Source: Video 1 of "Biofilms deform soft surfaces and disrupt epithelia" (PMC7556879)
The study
The authors grow bacterial biofilms on soft, tissue-like materials and ask how the biofilm and the material beneath it interact mechanically. Thin (about 100 µm) polyethylene glycol hydrogel films line the bottom of microfluidic channels, and biofilms grow on them under flow.

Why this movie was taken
It follows one site over time from the start of flow. The bacteria are Vibrio cholerae Rg, a rugose variant of strain A1552 that constitutively secretes extracellular matrix. The hydrogel has an elastic modulus of 38 kPa and contains 0.1 µm red fluorescent tracer particles, which mark the gel, not the bacteria; they are presumably the magenta signal on a pale background. Left: brightfield, x-y. Middle: tracer particles, x-y. Narrow strip at right: tracer particles in x-z section, apparently turned on its side so that depth runs horizontally; which way is up is not labelled. Spinning-disk confocal microscopy. The printed clock runs from 0 to 15 hr; the frame interval is not stated. Scale bar 20 µm.

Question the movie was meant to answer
As a biofilm grows, does the hydrogel under and around it change shape, and if so when, where and by how much?

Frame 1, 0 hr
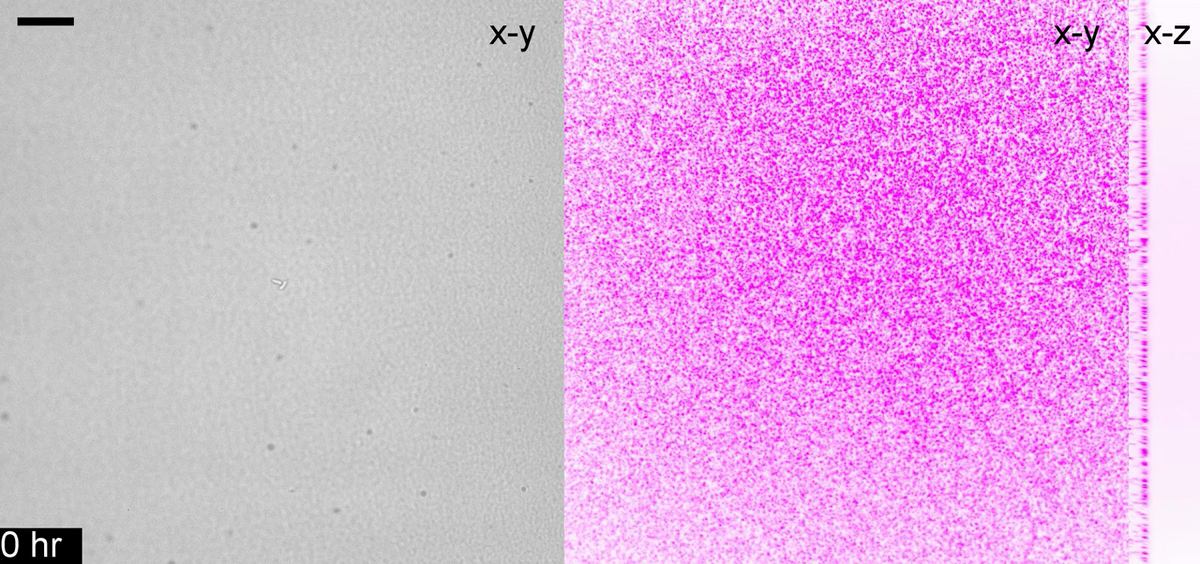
A biofilm is about to be founded on an elastic surface by what look like two *Vibrio cholerae* rods, each a few micrometres long, touching end to side near the middle of the field. They may be sisters from a recent division or cells that landed together; one frame cannot tell. This rugose strain makes matrix constitutively, so the founders need no switch into a biofilm state. In other work, *V. cholerae* matrix consists of Vibrio polysaccharide plus proteins: RbmA links cells to one another, while Bap1 and RbmC help anchor the community to its substrate. Flow supplies nutrients and carries away loose cells, so a cluster grows mainly from daughters held in place by matrix.

The experiment asks whether that growth loads the hydrogel. A cohesive biofilm that expands while gripping its substrate should build up internal stress, and an attached soft gel could be pulled or pushed out of shape with it.

At present the gel appears undeformed. Its tracers form a straight, thin layer in x-z, with no bulge or dent, and show no local disturbance around the cells in x-y; their broad brightness gradient probably reflects uneven illumination or slight tilt. This flat state is the reference for later deformation.

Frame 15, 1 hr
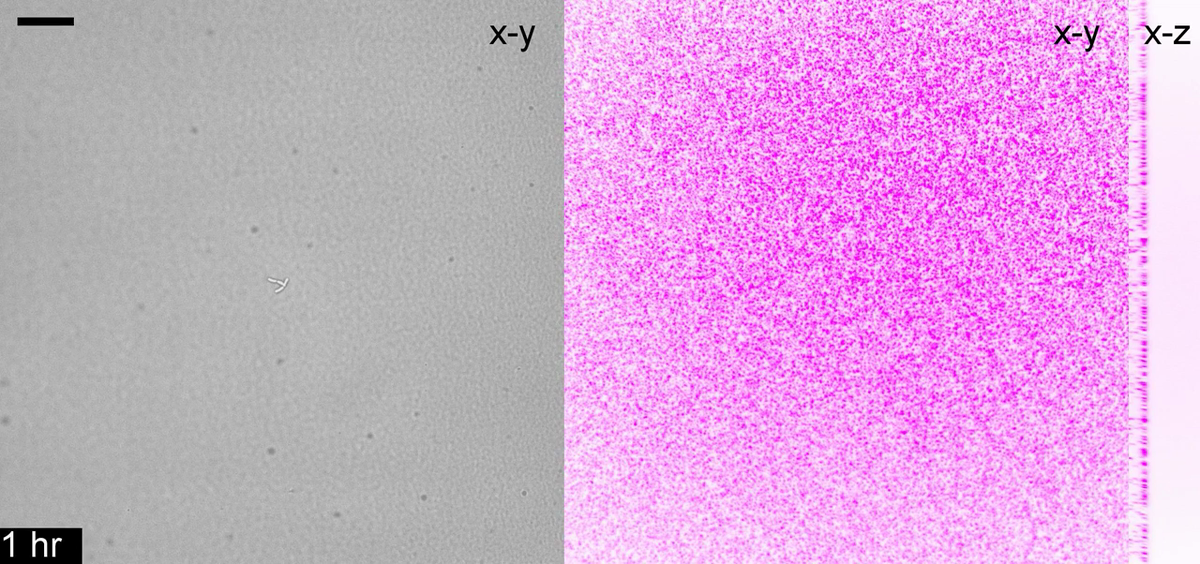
Both founders have grown along their long axes and apparently divided once within the hour, so about four rods now form a small branched cluster where there were two. Each original arm is about twice as long, and narrow gaps partway along suggest new division sites, although brightfield cannot show whether every pair has fully separated. That implies roughly one doubling per hour or somewhat faster.

The daughters have stayed in line with their mothers and in contact under flow, which indicates that cells are retained by adhesion to one another, to the gel, or to both. Matrix secretion is the probable cause, but matrix is not labelled here. With open gel on all sides, the rods can lengthen outward with little to confine them, so little compressive stress should build up yet.

The hydrogel supports this: its tracer layer remains straight in x-z, with no local disturbance in x-y. A handful of cells does not deform this 38 kPa gel detectably.

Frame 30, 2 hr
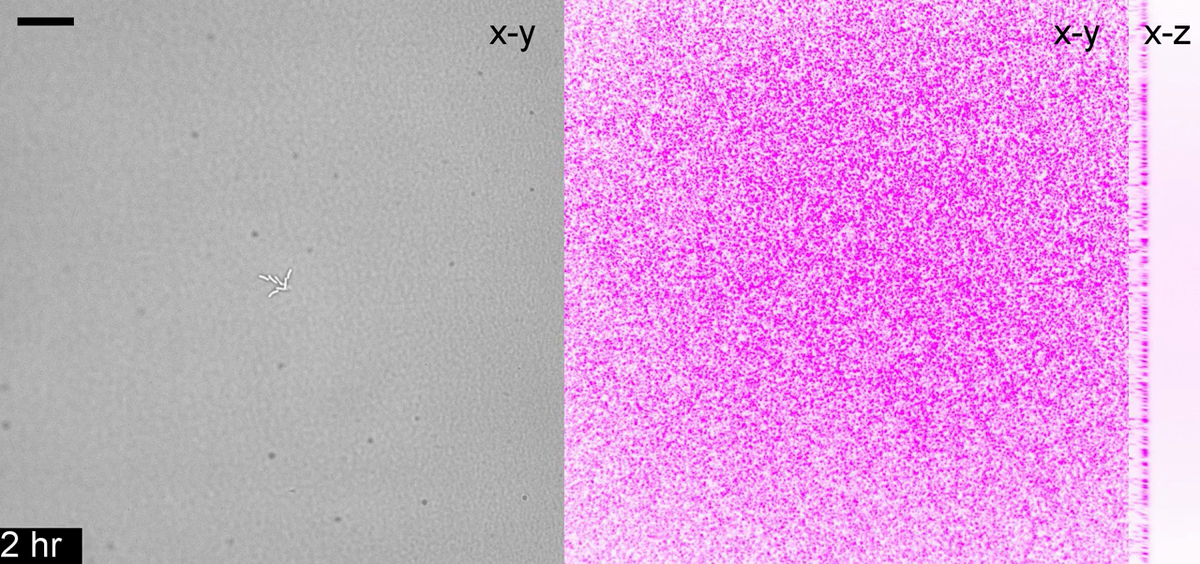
The cluster has gone through roughly another doubling, from about four rods to perhaps seven or eight, though touching cells cannot be counted exactly in brightfield. That fits the earlier estimate of about one doubling per hour. The image seems to refresh only about once an hour, so the order of divisions is not resolved.

The daughters now splay outward as several arms from a shared centre, and the colony spans roughly 11 µm instead of 7 µm. Growing rods probably push against their neighbours and buckle or pivot out of line while adhesion, presumably through matrix, keeps them together. The colony still looks like a loose, flat layer with gaps between arms, so growth can be relieved by spreading over free gel.

The hydrogel shows no response: its tracer layer stays straight in x-z. The tracers look brighter and sharper across the whole field, not around the cells, which suggests a small focus change and not deformation.

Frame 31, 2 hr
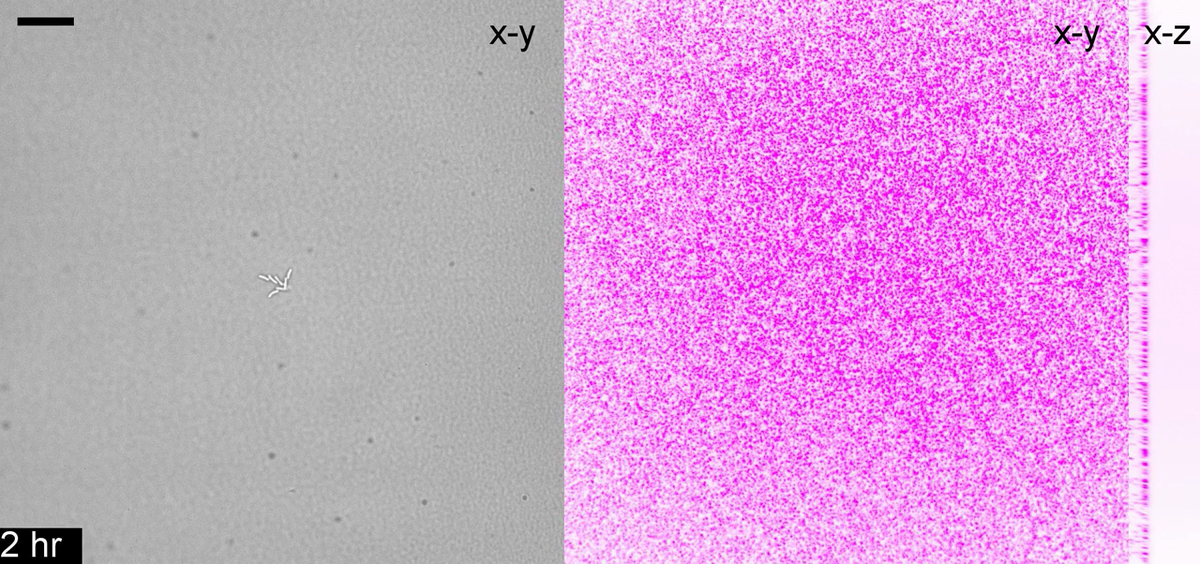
The colony and the gel show no change here: the same seven or eight rods sit in the same splayed arrangement, and the hydrogel's tracers keep the same pattern in x-y and the same straight layer in x-z. The clock still reads 2 hr, and even the fine tracer pattern repeats, so this is almost certainly the same time point held on screen, which supports the earlier reading that the image refreshes about once an hour.

It therefore should not be taken as a pause in growth. Rods doubling about hourly would lengthen visibly within a good fraction of an hour, so a real stall would need a later clock reading with no added length. The standing conclusion is unchanged: at this size, the colony does not detectably deform the 38 kPa gel.

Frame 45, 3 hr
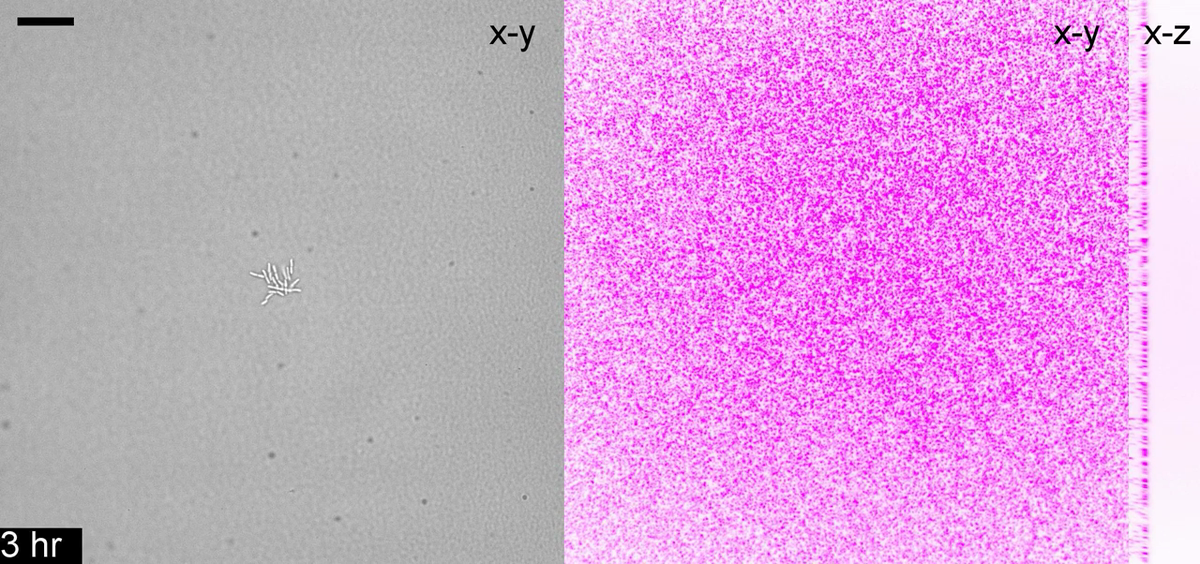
The colony has gone through about one more doubling, to roughly 14 to 16 rods, which confirms that the repeated 2 hr view was not a pause in growth. Its longest span has risen from about 11 to 18 µm, so its footprint has kept pace with cell number: the daughters are still spreading over free gel as a single layer, with no visible sign of piling up.

The arrangement is changing, though. On one side several rods now lie nearly parallel in a fan, where before there were mostly single arms. Sister cells probably slide or fold alongside each other as they elongate against neighbours that adhesion holds in place, an early step toward crowding. Gaps remain and the edge is open, so growth stress can probably still be relieved sideways.

The hydrogel remains undeformed within this resolution: its tracer layer is straight in x-z, and the tracer pattern in x-y is essentially unchanged, including beneath the colony.

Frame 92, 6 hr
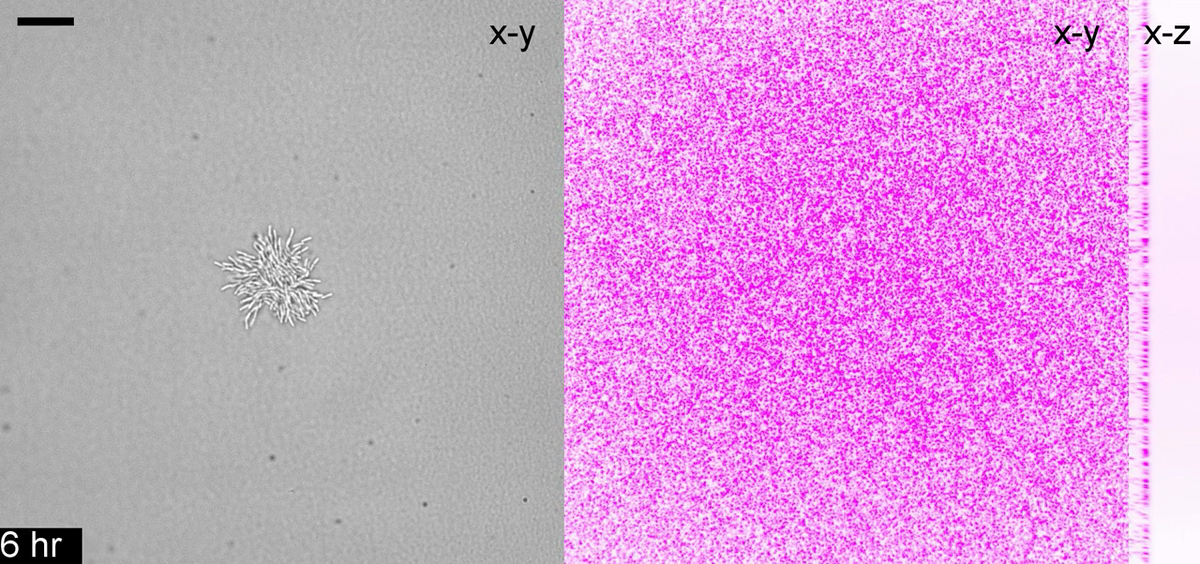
The colony is changing from a loose, branched sheet into a crowded disc. Its longest span has risen from about 18 µm to 33 µm by 5 hr and 41 µm by 6 hr, so spreading continues without an obvious stall. The footprint has grown roughly fivefold, while hourly doubling would give about eightfold more cells. Tighter packing could explain the difference, as could slower division or some cells leaving the surface layer, and the crowded rods cannot be counted.

The rim and core now differ. Edge rods point outward like spokes, still free to extend over open gel, while the gaps between arms in the interior have largely filled. Core cells look shorter and more jumbled, so some may be tilting upward. In other work, compressed, surface-bound *V. cholerae* rods reorient vertically near the centre, but brightfield alone cannot confirm that here.

Compression is therefore probably building in the core, yet the hydrogel shows no visible response: its tracer layer stays straight in x-z, and no pattern forms beneath the colony in x-y.

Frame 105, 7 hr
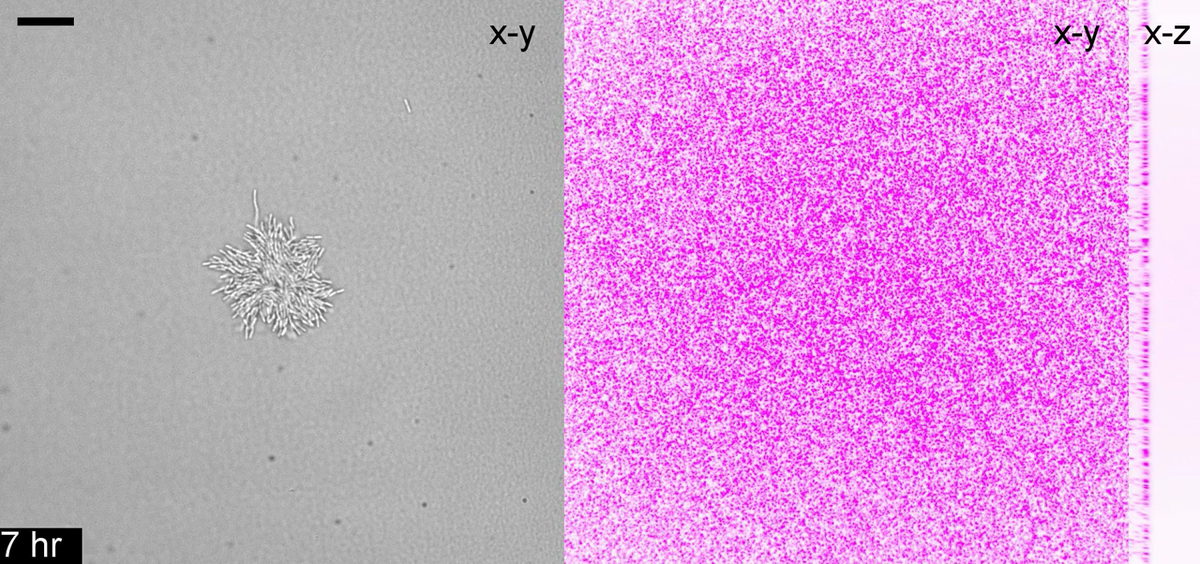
The colony is still growing, but its footprint lags further behind the earlier hourly doubling. Its main body has widened from about 41 to 50 µm, roughly 1.4 to 1.5 times the area, and its width has risen by a fairly steady 8 to 9 µm per hour since 5 hr. Slower division or cell loss could explain this, but core cells tilting or piling upward would fit too: outlines in the core are blurrier and more tightly packed, while rim rods still lie flat in outward-pointing bundles.

A thin filament now extends about 12 µm beyond the rim. It is longer than one rod should add in an hour and shows none of the gaps seen between neighbouring rods, so it may be a chain of unseparated cells, an undivided cell, or a piece caught from the flow. A lone rod has also appeared on open gel, probably shed from a colony and reattached.

The hydrogel shows no obvious deformation in either tracer view. Its x-z layer may have shifted by a few tenths of a micrometre beneath the core, but that is at the limit of detection, so any loading by the crowded core is still having almost no effect on this 38 kPa gel.

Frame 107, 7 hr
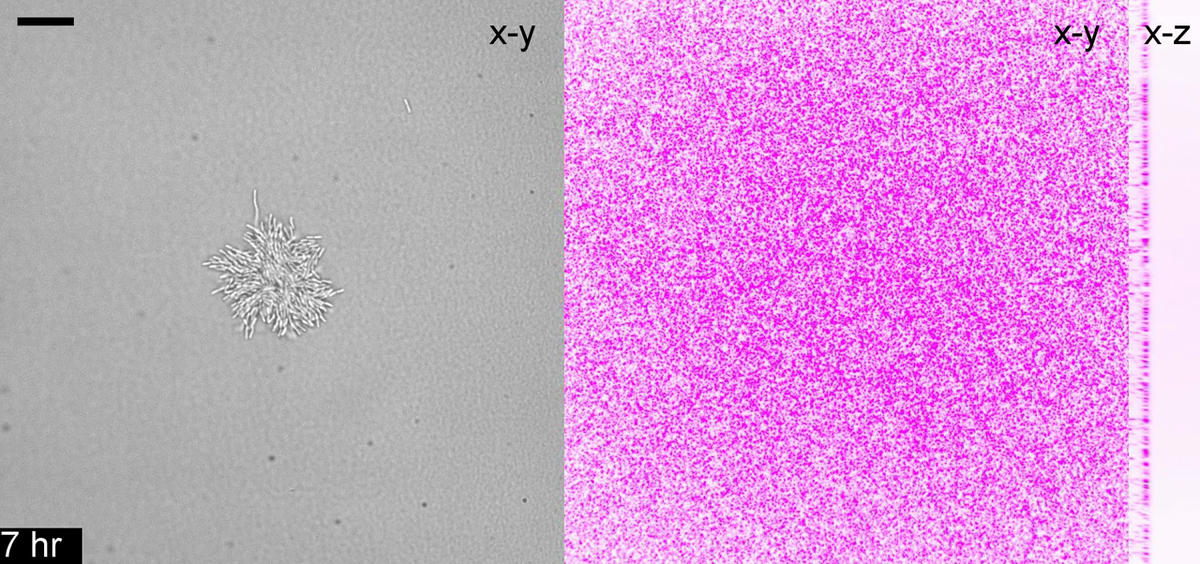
The biofilm and the hydrogel show no change: the packed core, the outward-pointing rim bundles, the protruding chain and the lone rod all sit exactly where they were, and the gel's tracers repeat the same fine pattern in x-y and the same nearly straight layer in x-z. With the clock still at 7 hr, this is almost certainly one time point held on screen, as at 2 hr, so it does not mean that growth has stalled.

For the same reason, the stillness of the chain and the lone rod says nothing about how firmly they are attached under flow. The next clock reading can test that, and can also show whether the colony keeps widening by 8 to 9 µm per hour or slows as the core thickens. Until then, the conclusion stands that a colony about 50 µm wide moves this gel by no more than a few tenths of a micrometre, if at all.

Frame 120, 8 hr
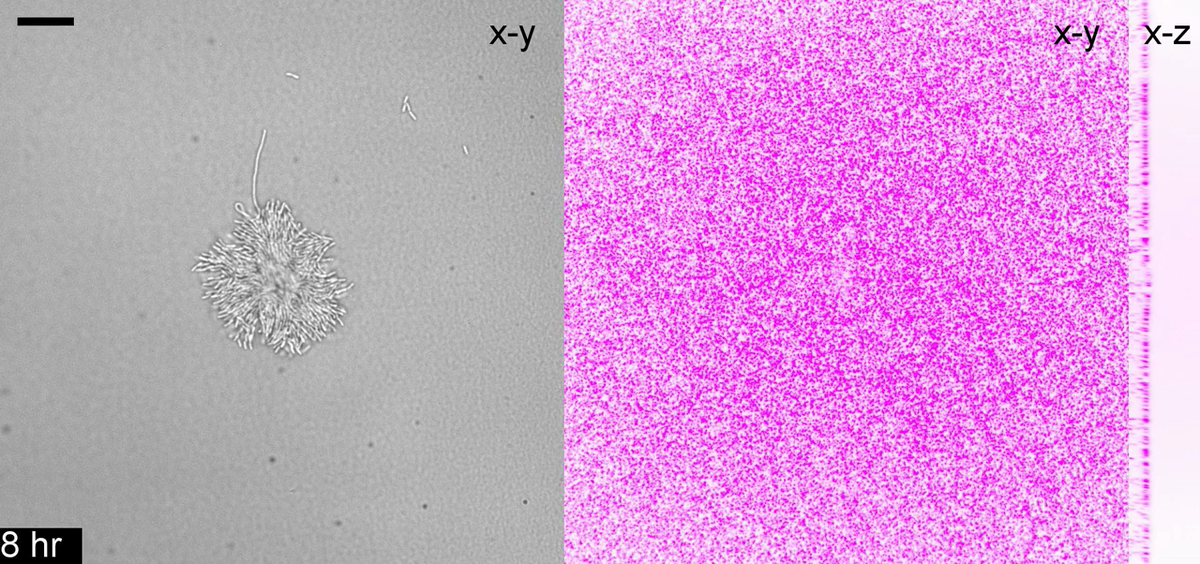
The hydrogel is giving its first clear response to the growing colony. Beneath the core its x-z tracer layer bows by about 1 µm toward the tracer-free side over some 20 µm, while the layer on either side stays straight. The tracers in x-y thin into a faint pale patch at the same place, as expected if the gel surface is leaving the focal plane. A thicker core could dim the tracers, but it would not shift their layer to one side. Growth is probably now loading the gel enough to move it, although whether the core pulls or pushes cannot yet be read.

The main body has widened from about 50 to 57 µm, with area again rising roughly 1.5-fold. The protruding filament has more than doubled, from about 12 to 27 µm, as expected if it elongates along its whole length; it still shows no gaps between cells. That argues against slower growth at the edge and makes crowding or upward growth in the blurred core more likely. A small loop beside the filament's base suggests that another filament has buckled while held in place.

The lone rod stayed put and now forms a small branched cluster, so it was attached and dividing; two more rods have appeared on open gel.

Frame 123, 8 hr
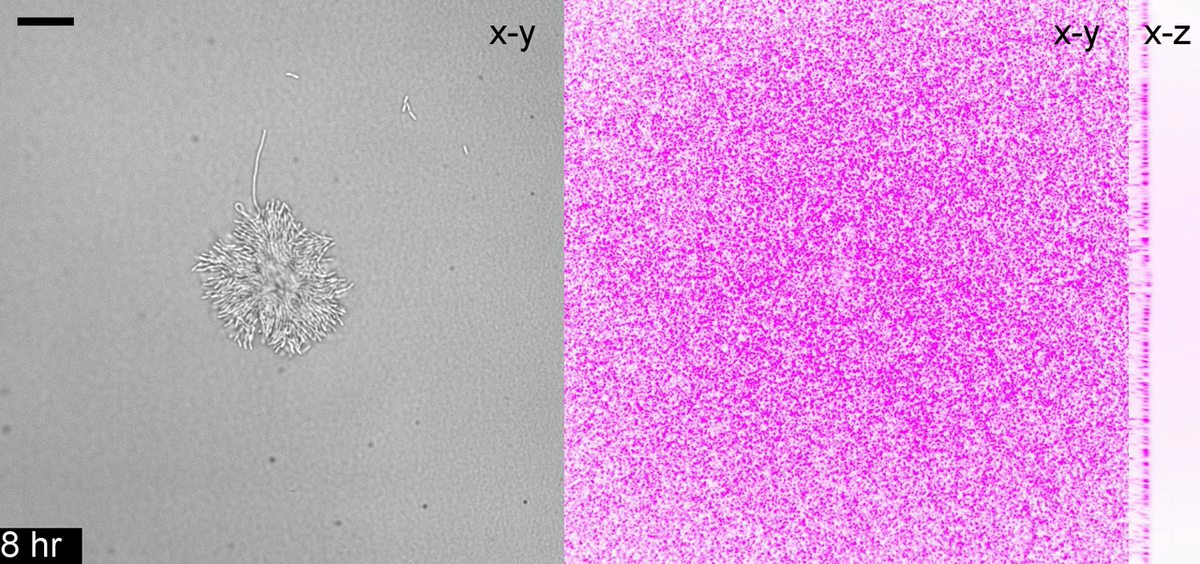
The biofilm and the hydrogel show no change. The packed core, the long filament with the loop at its base, the small satellite cluster and the two newer rods are all exactly where they were, and the gel's fine tracer pattern repeats. With the clock still at 8 hr, this is almost certainly the same time point held on screen, so it says nothing about growth rate or attachment.

The faint pale patch and the bow of about 1 µm in the x-z layer are both still there beneath the core, but because this is the same image they are not independent confirmation. A displacement driven by the growing colony should become stronger at the next reading, stay centred under the core and keep bending the layer to the same side. If the colony grips the gel as it spreads, tracers around the core should also be carried outward.

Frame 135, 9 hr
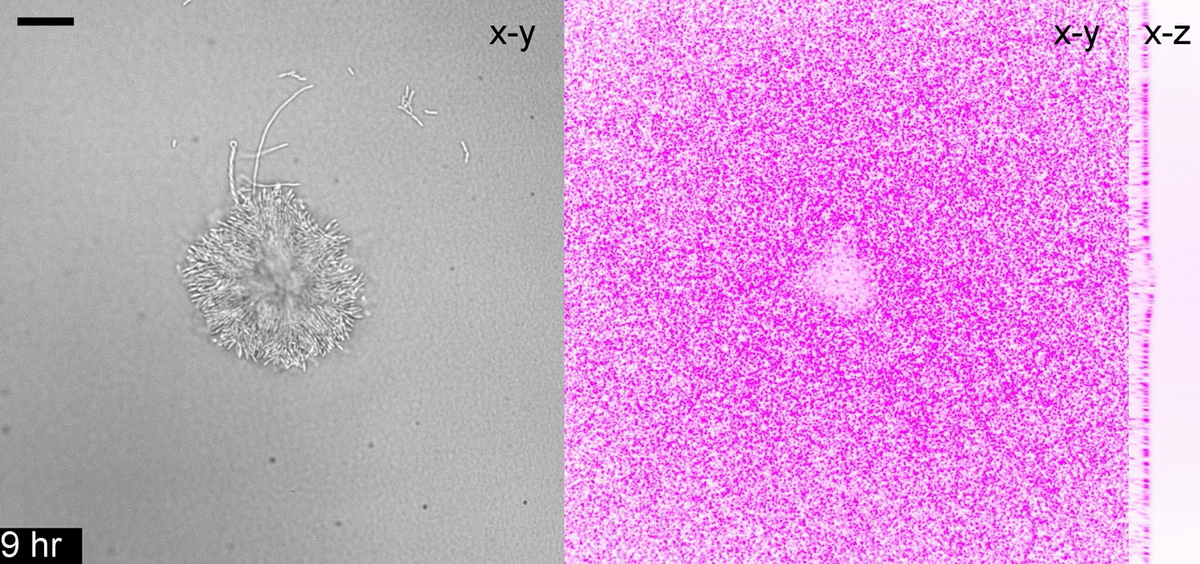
The hydrogel's displacement beneath the colony's core is now unmistakable. The faint patch of tracer loss has become a distinct area roughly 25 µm across, still centred under the core, and the x-z layer there bows by about 2.5 µm, up from about 1 µm and to the same side. Tracers have therefore moved out of the focal plane. Whether the gel is rising or sinking cannot be read without knowing which way is up.

The gel is also moving sideways: tracers around the core have shifted outward on all sides by roughly half to one micrometre, fading to almost nothing by the rim. An adherent mat that expands would drag the gel outward like this while becoming compressed itself, although push from a thickening core remains possible. The bow has more than doubled while the colony has widened only from about 57 to 66 µm; hourly images cannot tell a sudden threshold from a steady acceleration. Rim rods still point outward over open gel.

The free filament has lengthened to about 45 µm and curved. The loop has become a hairpin whose two strands are wound around each other, as a filament would do if it kept growing and turning with its base held.

